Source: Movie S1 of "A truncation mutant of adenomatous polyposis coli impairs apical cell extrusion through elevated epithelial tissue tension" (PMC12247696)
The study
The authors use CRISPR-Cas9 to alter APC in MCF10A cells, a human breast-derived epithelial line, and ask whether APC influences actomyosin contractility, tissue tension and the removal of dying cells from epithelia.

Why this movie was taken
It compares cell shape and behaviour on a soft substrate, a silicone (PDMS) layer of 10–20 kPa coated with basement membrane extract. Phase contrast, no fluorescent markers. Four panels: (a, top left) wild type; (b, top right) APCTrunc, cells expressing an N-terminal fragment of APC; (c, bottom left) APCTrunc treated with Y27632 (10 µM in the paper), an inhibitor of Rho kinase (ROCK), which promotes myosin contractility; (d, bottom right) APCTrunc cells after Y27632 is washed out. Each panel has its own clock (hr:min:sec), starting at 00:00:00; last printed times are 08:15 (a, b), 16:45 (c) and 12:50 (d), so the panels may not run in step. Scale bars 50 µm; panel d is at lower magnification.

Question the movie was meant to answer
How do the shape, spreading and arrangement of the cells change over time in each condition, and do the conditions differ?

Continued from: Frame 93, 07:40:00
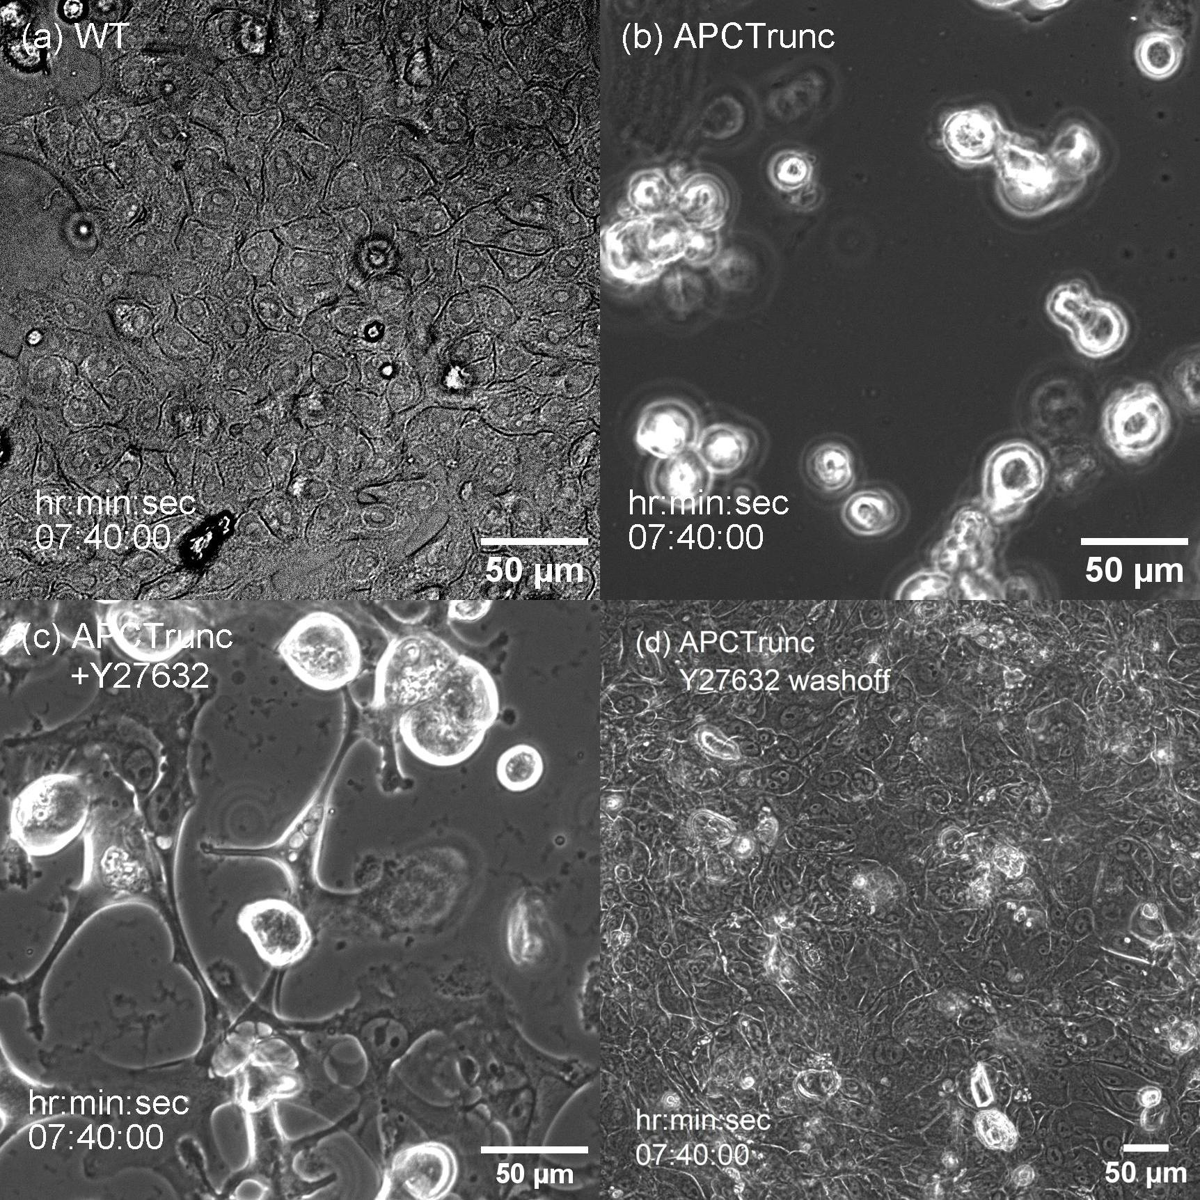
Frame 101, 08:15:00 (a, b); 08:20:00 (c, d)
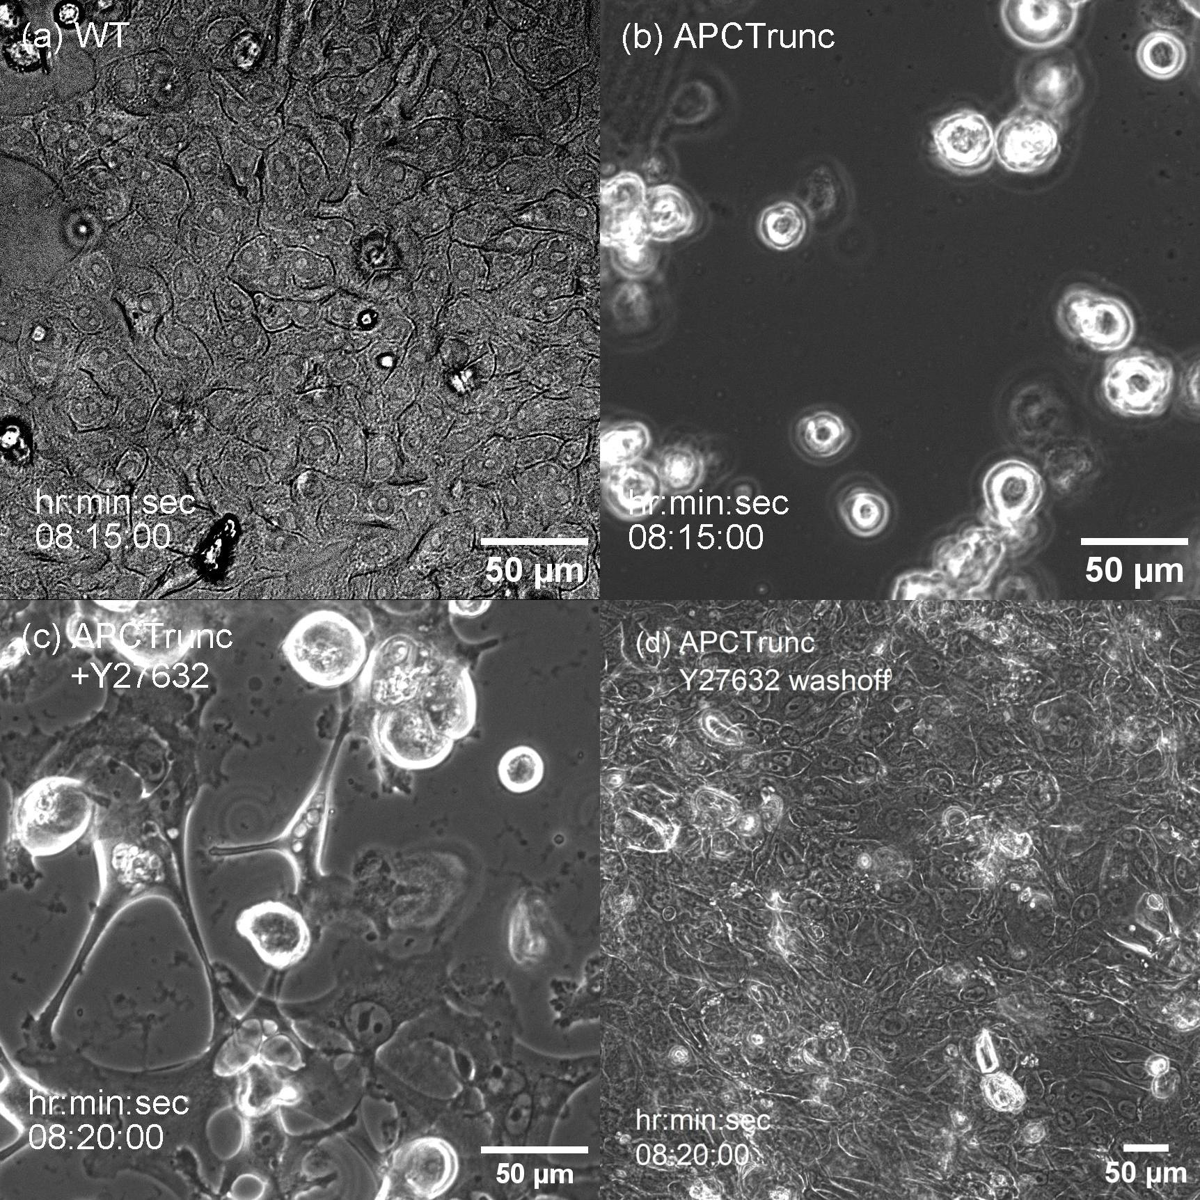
The washout layer now begins to slide and shear, the first large-scale sign that tension may be returning. From about 07:45 its lower-left part travels upward at roughly 1 µm/min while the opposite corner moves at less than half that speed, so by 08:20 it has gone about 45 µm against about 13 µm. Such a gradient cannot be stage drift. A bright-edged, angular opening or lifted fold then appears at the faster side by 08:15-08:20. Returning ROCK activity probably lets myosin pull through the junctions until the grip on the matrix slips, though ordinary collective migration could start the same way, and the layer remains continuous.

Untreated APCTrunc cells end their recording rounded. The upper trio's bent mass stretches, then rounds against one partner by 08:10-08:15, leaving only a narrow contact with the outer one, which lifts out of focus. The dumbbell's smaller cell is drawn against its larger mate, and another ball moves about 18 µm to abut them. One isolated cell puts out a short taper that is gone by 08:15.

With Y27632, two cells narrow and straighten their arms, and the three-armed cell withdraws its curved lower one. They therefore keep some tension without rounding up. Wild-type cells finish as a stable, flat sheet.

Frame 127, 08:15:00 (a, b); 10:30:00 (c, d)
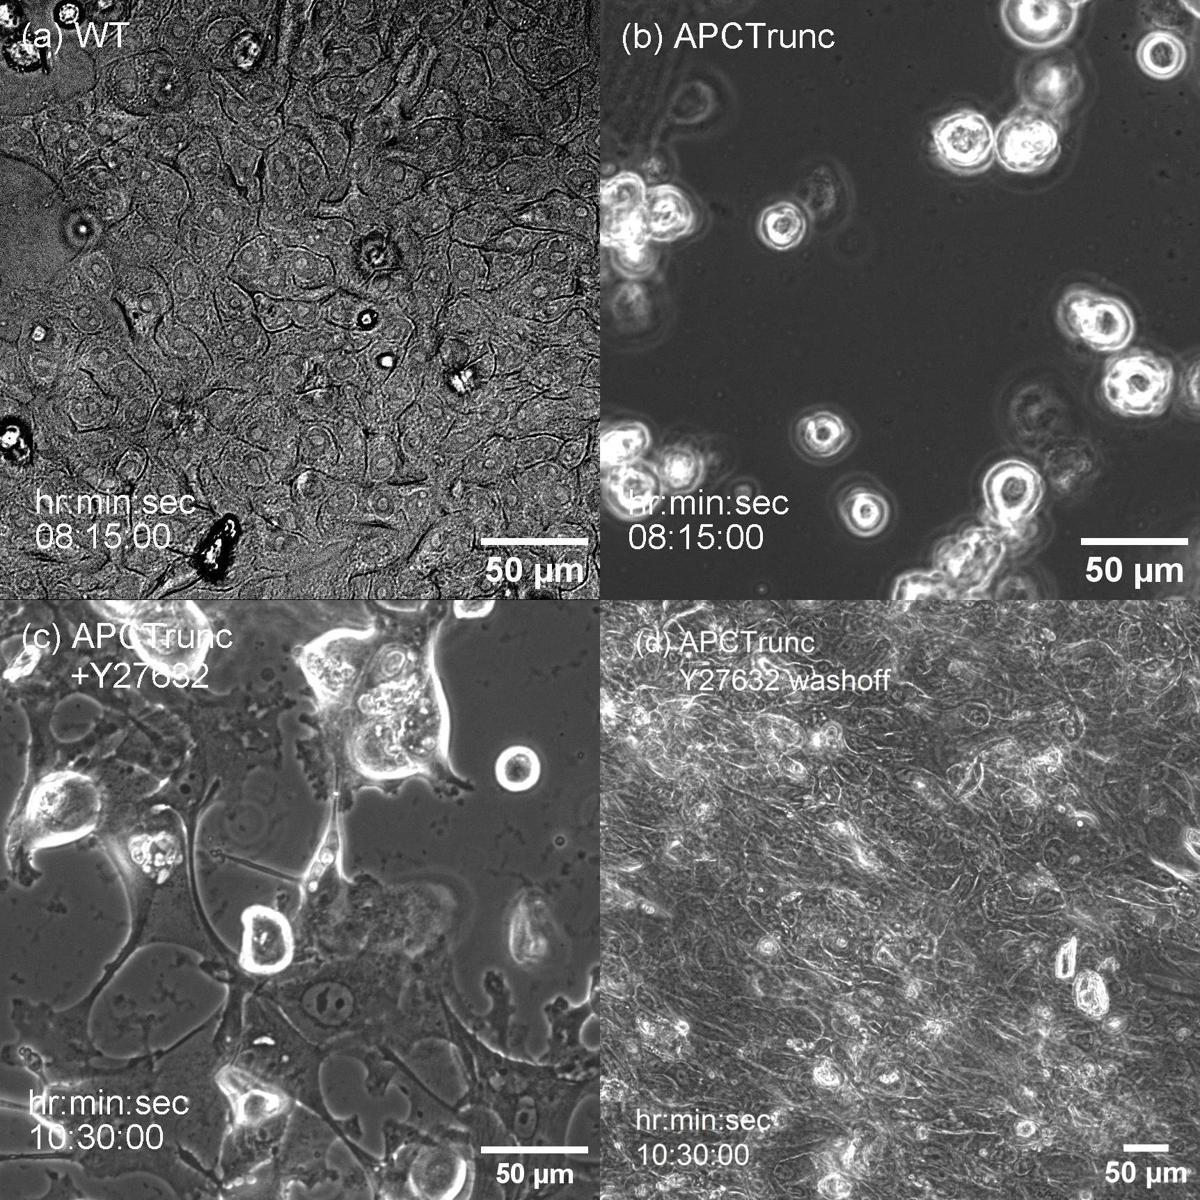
The washout layer keeps sliding as a sheared, connected sheet, so its slip over the matrix is sustained rather than a local tear. Between 08:20 and 10:30 its cells and bright bodies travel together but by unequal distances, roughly 80 µm in the upper part farthest from the moving side and about 140-160 µm lower down, at about 1-2 µm/min for much of the time. Its elongated cells also become more visibly aligned in parallel streaks, as expected when a tissue is stretched along one direction. Recovered ROCK activity probably lets myosin pull through junctions, though ordinary collective migration could do the same. The angular opening or fold has gone by 09:00, and no gap follows it, so the junctions hold.

With ROCK still inhibited, the haloed upper cluster turns from smooth lobes into an angular mass with concave edges and pointed corners, and the round cell on the left spreads a skirt. Lower cells fill much of the space beneath the arched cell with thin, joined sheets. Spreading therefore continues late.

Wild-type and untreated APCTrunc recordings have ended, so their unchanged images carry no new information.

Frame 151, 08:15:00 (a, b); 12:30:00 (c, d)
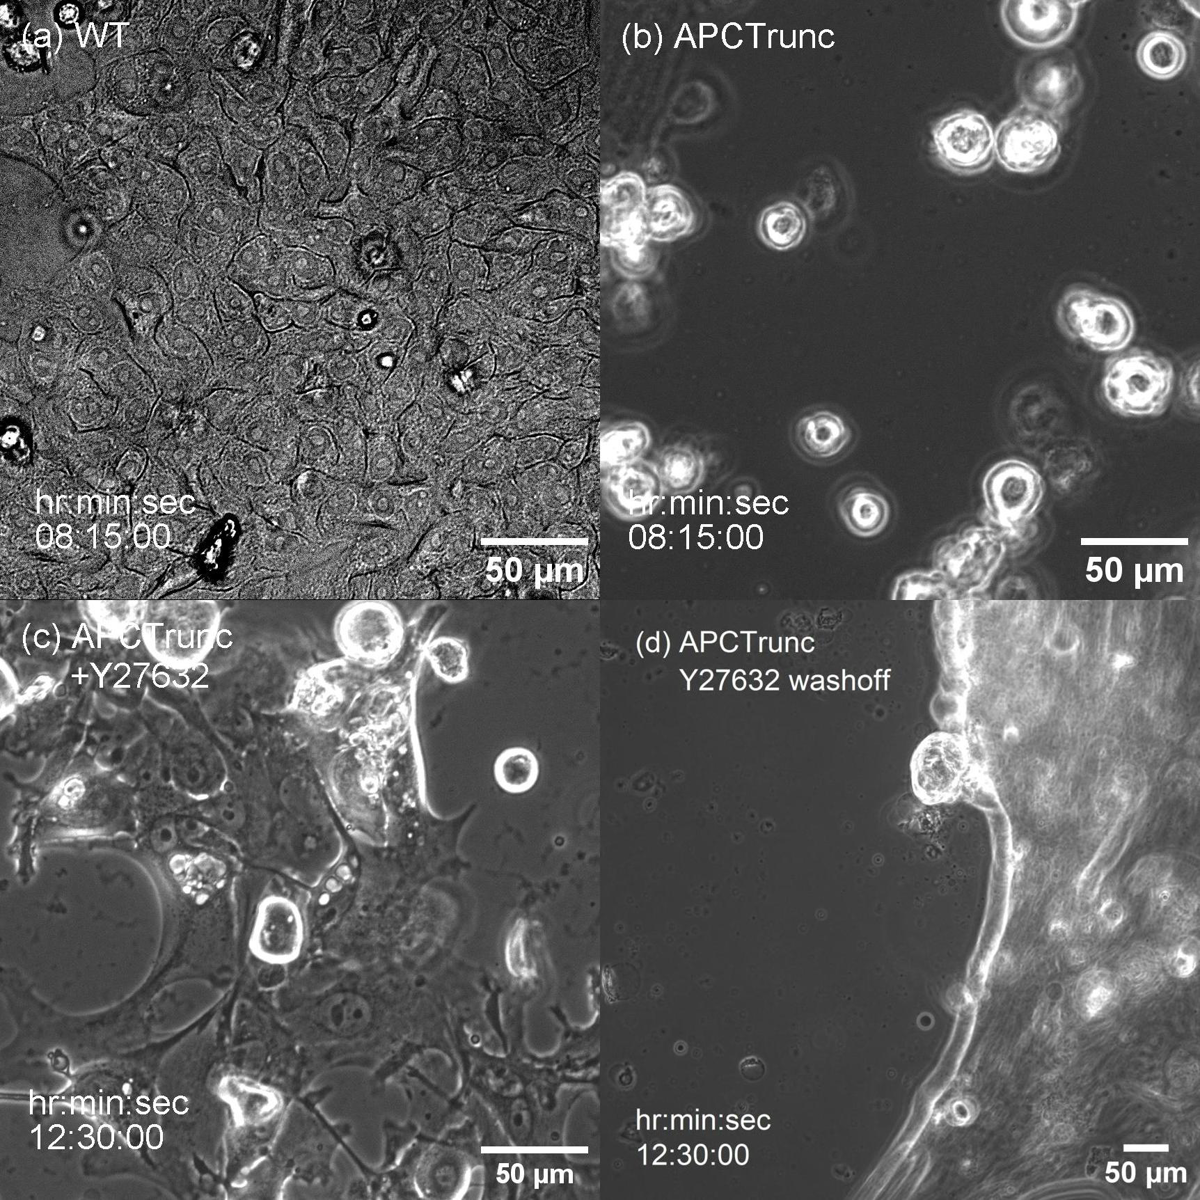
The washout layer now comes off the soft matrix as one connected tissue. Its slide quickens from 1-2 µm/min to about 13-22 µm/min at 11:50-12:05, as it goes out of focus, perhaps lifting or thickening, and then to about 40 µm/min by 12:15-12:30. A smooth, thick-rimmed hole is carried in by 12:05-12:10 and crosses the field at nearly constant size; a rolled outer edge enters at 12:20 and by 12:30 has bared more than half the field. Hole, edge and the tissue between them travel together, while debris on the bared matrix stays put, so the tissue moves over its support. Epithelial cells do not usually crawl this fast, so the sheet is already loose and is being pulled from beyond the field, or carried off. Restored ROCK-driven myosin activity probably strained junctions that held while matrix adhesions gave way; in MDCK monolayers such detachment is driven by contraction and blocked by blebbistatin (PMC6398478). Ageing of a dense culture could also cause peeling.

With ROCK still inhibited, APCTrunc cells go the other way: the haloed cell at the left flattens, the upper cluster thins, and sheets fill much of the space beneath it. One remaining gap is smooth and circular, suggesting modest residual edge tension.

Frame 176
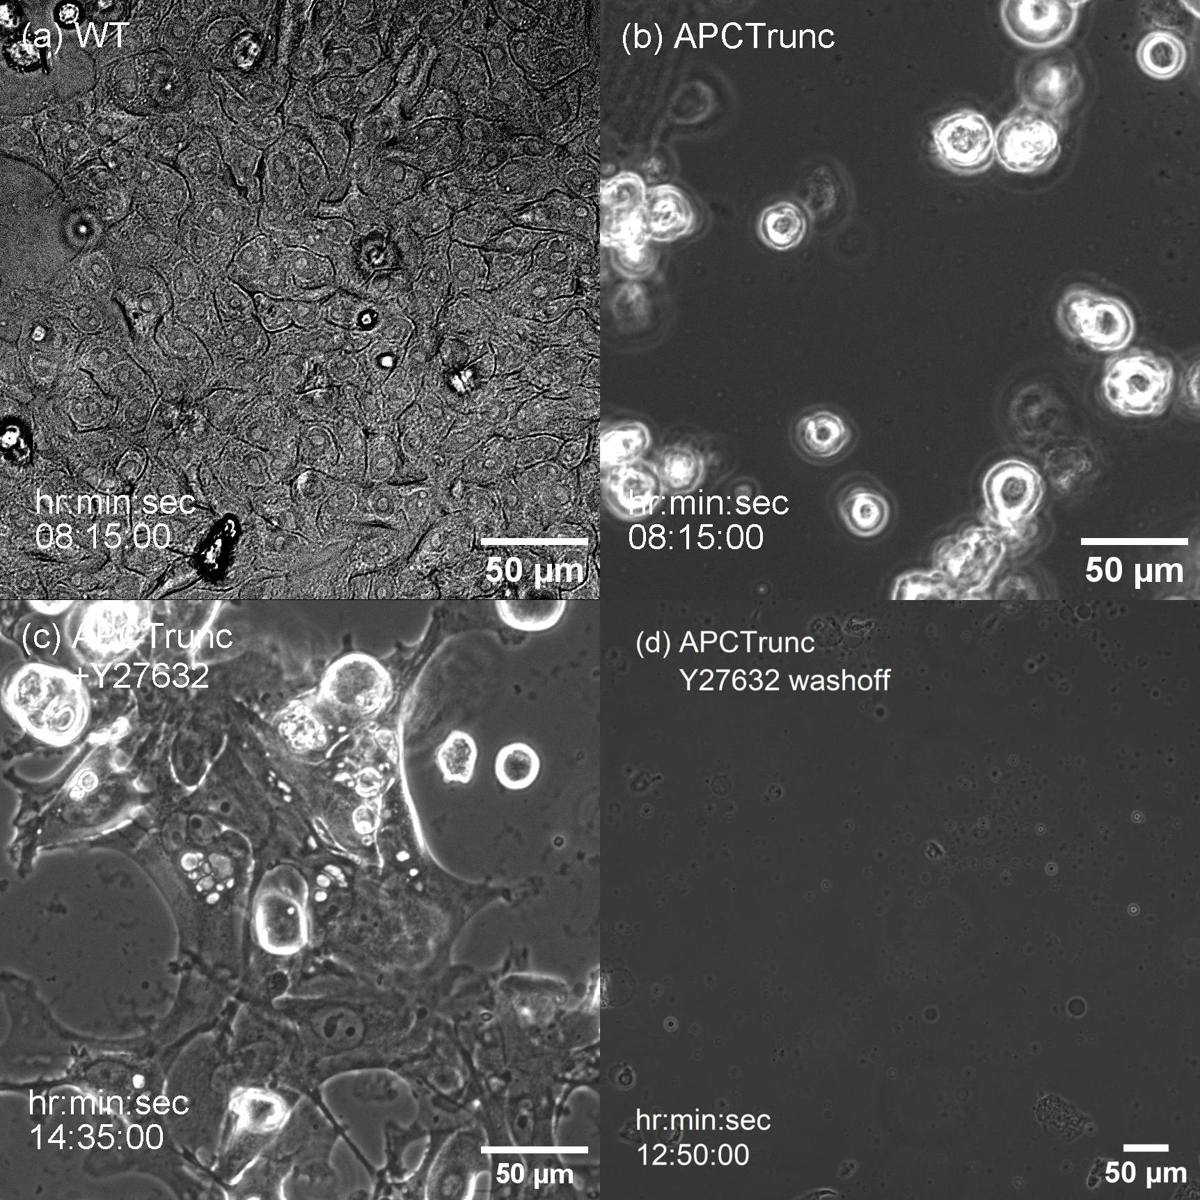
The washout layer has now come away completely: its rolled edge travels more than 200 µm in five minutes, leaves only a corner of tissue by 12:40, and is gone by 12:45, with the recording ending on bare matrix at 12:50. That so few cells stayed behind indicates that junctions outlasted matrix adhesions. Restored ROCK-driven myosin tension remains the likely cause, but once freed, the sheet could also have floated off, so this last speed does not measure contraction alone.

With ROCK still inhibited, APCTrunc cells stay attached well past that time. A folded, streaked body that lay almost unchanged at the right for over 13 hours is touched by advancing neighbours from about 13:15, tilts, and between 13:55 and 14:10 is opened out against them into thin, ruffled material. It may be a poorly attached or dying cell, or a fold of matrix, so the neighbours' pull is clearer than any late spreading of its own. Faint streaks now fan from the arched edge over bare matrix, probably wrinkles raised by traction. The circular gap widens slightly, so the cells do not simply close openings, and concave edges and taut arms show that tension persists. A small round cell leaves the arched edge and shifts about 45 µm, so some cells remain weakly held.

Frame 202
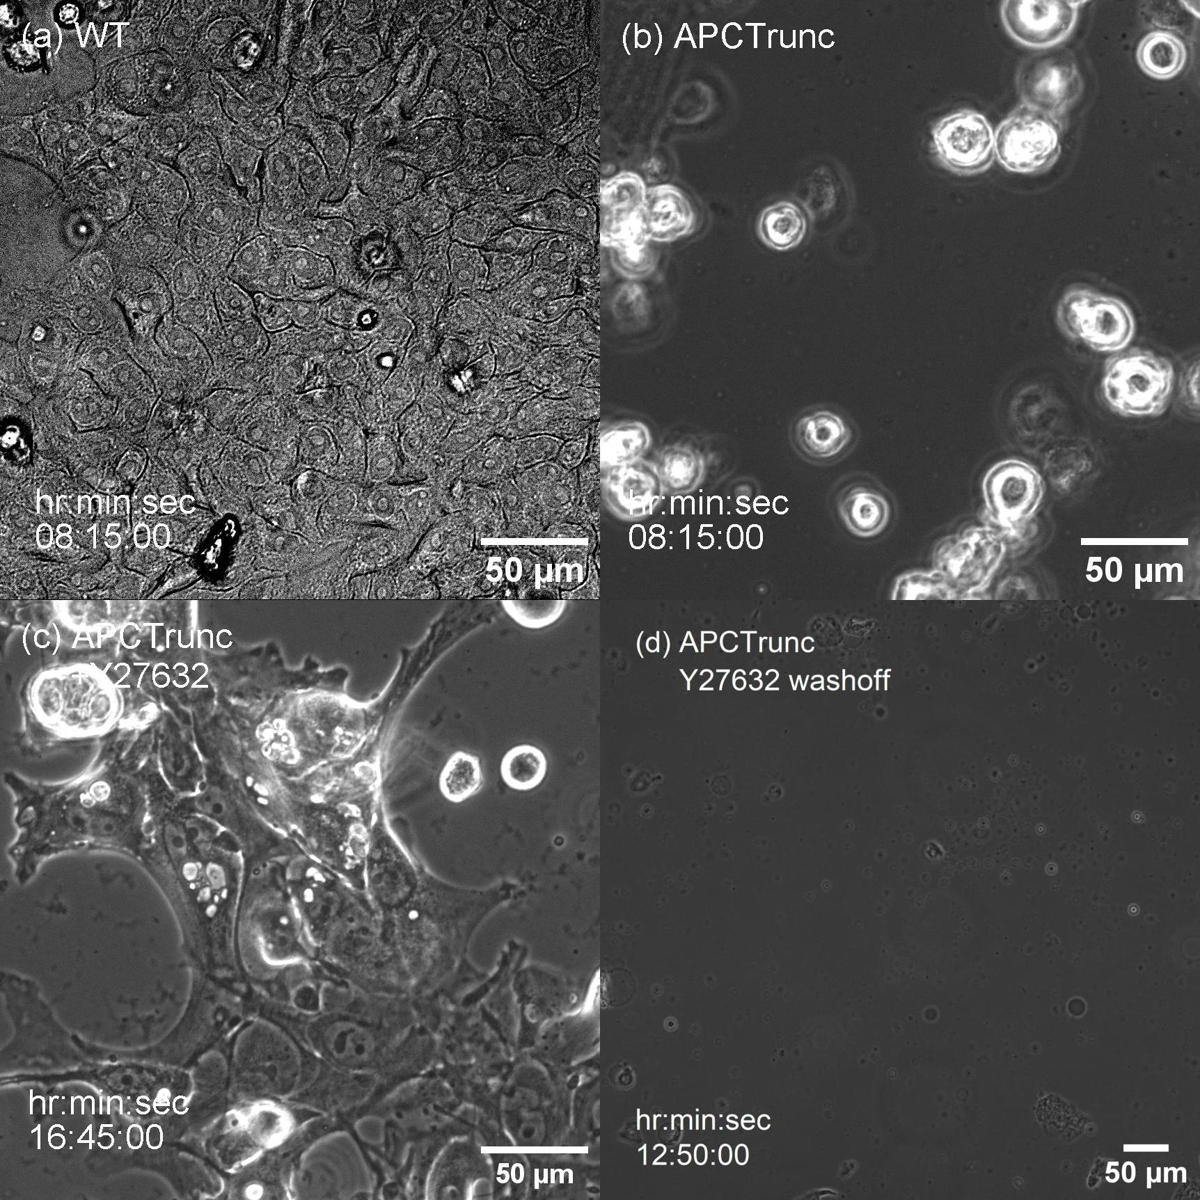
With ROCK still inhibited, APCTrunc cells keep flattening into a joined, branched sheet to the end of the recording. The thick cell beside the arched edge sinks from a haloed ball into a dome by about 15:40, then a thin body with a concave upper margin. The central oval cell loses much of its bright outline from about 15:20, and cells fill a lower gap. Delayed spreading is therefore still possible after 16 hours, probably because the relaxed cortex lets adhesion and actin assembly win.

Tension is reduced, not abolished: the arched edge draws inward roughly 13 µm near its middle, and the streaks fanning from it over bare matrix persist and become straighter and more distinct. They are probably traction wrinkles, which contractile cells raise on deformable substrates (PMC9010416), though very thin protrusions could look similar. Two isolated cells and the upper-left cluster stay rounded, so inhibition does not make every cell spread.

The other recordings have ended; without an untreated culture followed this long, very late effects of ROCK inhibition cannot be separated from time alone.

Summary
Spreading on this soft matrix reflects a contest: integrin adhesion and actin assembly flatten cells, while ROCK-driven myosin pulls them inward, partly through their contacts. Wild-type cells begin round, gather into strands by about 03:10, join into thin sheets by 05:25 and are nearly confluent by 08:15. APCTrunc cells also attach, and some flatten within the first half hour. From about 02:45, groups shorten, thicken and break contacts; by 06:10 most are rounded, and they remain so at 08:15. With Y27632, APCTrunc cells instead extend branched arms from about 00:45. Some thick cells still flatten after 15:00, and a joined, branched sheet is present at 16:45. Concave edges, retracting arms and one abrupt rounding at 04:05-04:15 show that tension is reduced, not abolished. After washout, a dense layer creeps only slowly for hours, slides and shears from about 07:45, and between about 12:05 and 12:45 leaves the field as one connected tissue at up to about 40 µm/min. Restored myosin tension probably overcame its matrix adhesions, though the movie measures neither.

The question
Partly answered. The conditions clearly differ: wild-type cells form a flat sheet (06:10, 08:15), APCTrunc cells spread briefly and then round up (03:10, 06:10, 08:15), many Y27632-treated APCTrunc cells stay spread and branched (03:10, 08:20, 16:45), and the washout layer detaches (12:30, 12:50). This supports ROCK activity as a cause of failed APCTrunc spreading; in mouse mammary cells lacking E-cadherin, Y27632 or blebbistatin likewise rescues adhesion and spreading (PMC6707221). Weak adhesion could still contribute, and force is not measured. Each condition is one field. Wild-type cells started more crowded, which may favour sheet formation. The washout case is least certain: it began as a dense layer and has no matched culture kept in Y27632.

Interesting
1. APCTrunc cells retract only after spreading. Contractility may build as adhesions and contacts mature. The sequence is clear; its cause is uncertain. Traction force microscopy with live myosin and paxillin reporters, at matched densities and with isolated cells, would test this.

2. The washout layer starts to slide nearly 8 hours into its recording and comes off only after 12, a long delay if the inhibitor was lost promptly. Tension may accumulate, or adhesions weaken, until a threshold. Slow sliding followed by acceleration is certain, but a link to ROCK is only moderately supported; contraction does drive detachment of other epithelial monolayers (PMC6398478). Matched cultures kept in Y27632, or given blebbistatin after washout, would test it; laser cuts could measure tension.

3. Many Y27632-treated cells contain clusters of bright, round bodies (03:10, 08:20, 16:45). These could be vacuoles, macropinosomes or engulfed cell remains, the last being relevant to dying-cell removal. Their presence is clear, their identity unknown. Labelled dextran, LAMP1 and caspase or dead-cell markers would separate these, with treated wild-type cells testing dependence on APC.

